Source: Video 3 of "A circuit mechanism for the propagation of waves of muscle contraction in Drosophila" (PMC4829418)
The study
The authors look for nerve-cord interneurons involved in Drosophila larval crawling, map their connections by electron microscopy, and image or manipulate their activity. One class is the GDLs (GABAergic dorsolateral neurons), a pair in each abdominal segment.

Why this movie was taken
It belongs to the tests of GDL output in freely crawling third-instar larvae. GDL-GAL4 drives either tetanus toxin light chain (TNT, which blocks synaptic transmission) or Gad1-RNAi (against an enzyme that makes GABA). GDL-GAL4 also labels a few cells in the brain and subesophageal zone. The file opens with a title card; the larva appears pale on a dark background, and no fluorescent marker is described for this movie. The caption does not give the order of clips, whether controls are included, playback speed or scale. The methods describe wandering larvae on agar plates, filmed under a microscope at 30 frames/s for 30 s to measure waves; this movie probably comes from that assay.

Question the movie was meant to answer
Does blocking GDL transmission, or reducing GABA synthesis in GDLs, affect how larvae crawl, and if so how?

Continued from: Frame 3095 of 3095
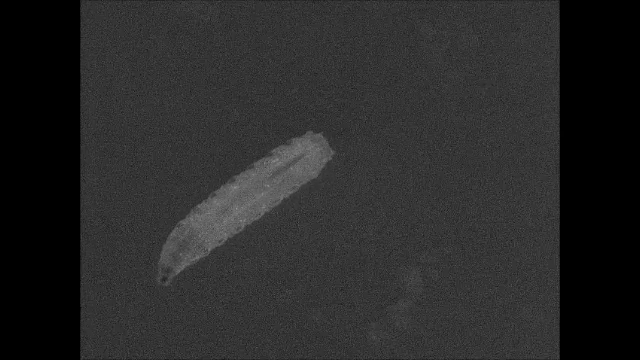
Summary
Forward crawling needs each larval segment to contract after its posterior neighbour. In this study's circuit, GDLs inhibit A27h, the premotor neuron that excites motor neurons in the same segment, and A27h excites the next GDL forward, so GABA probably helps time successive segments. The times below assume 30 frames/s.

The iav-GAL80 control crawled headfirst, stepping about every 25 frames (frames 183–330, 6–11 s). The GDL>TNT larva bent its front end repeatedly and held a nearly closed C with little tail movement (421–939, 14–31 s). It then opened and made three forward strides about 55 frames apart (by 1331, 44 s), but stopped again (1401, 47 s). With tsh-GAL80 probably blocking TNT in the nerve cord, a larva crawled steadily, with a stride about every 25–35 frames (1499–1702, 50–57 s). The hairpin control made one sharp turn and resumed crawling (1863–2003, 62–67 s). The Gad1-knockdown larva alternated deep bends with rare tail steps (2101–2885, 70–96 s), then crawled forward with strides about 65 frames apart (by 3095, 103 s).

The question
The movie answers partly. Both manipulations accompanied slow, interrupted crawling with repeated anterior bending, but neither caused paralysis. The GDL>TNT larva shows this at 421–1401, against controls at 183–330 and 1499–1702; the knockdown larva shows it at 2101–3095, against its control at 1863–2003. When these larvae did stride, contraction ran in the normal order, tail first and head about 30 frames later, with steps of roughly 0.07 to 0.13 body lengths. Published strides are about 0.13 body lengths (PMC3156121). The visible defect is therefore mainly in how often waves occur, about half the control rate at best and with long gaps. That fits a report that silencing GDLs slows forward locomotion (PMC5907184). Agreement between TNT and Gad1-RNAi points to lost GABA, and the tsh-GAL80 larva points to trunk neurons, most likely GDLs. Each genotype is represented by apparently one animal, playback speed is unknown, and pauses or head casting could contribute. Scrambled or overlapping waves, one meaning of "uncoordinated", are not seen, though small timing errors between neighbouring segments would be missed.

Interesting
The GDL>TNT larva lengthened its front segments while keeping a deep bend (841–932). Head extension may be controlled separately from bending, or internal pressure may simply push out relaxed segments. The movement is clear, but its link to GDLs is uncertain. Imaging muscle calcium on both sides, in silenced and control larvae, would test it.

Both GDL-deficient larvae bent repeatedly, often returning to the same side (561–939 and 2101–2885). GDL loss may favour turning over crawling, or unbalance left and right. Confidence is low, because the hairpin control also bent deeply. Scoring bend duration and side in many larvae, then silencing GDLs on one side, would separate these.

Both larvae later produced ordered strides (1150–1331 and 2885–3095), but with nearly motionless tails for much of the time between them. GDLs may matter more for starting the next wave than for carrying each one forward; incomplete silencing could also explain this. Confidence is high that ordered propulsion survives, moderate that the rhythm is slowed, and low on the reason. Measuring the gap between waves and their travel time separately, in many larvae, and silencing GDLs acutely before or during a wave, would help.

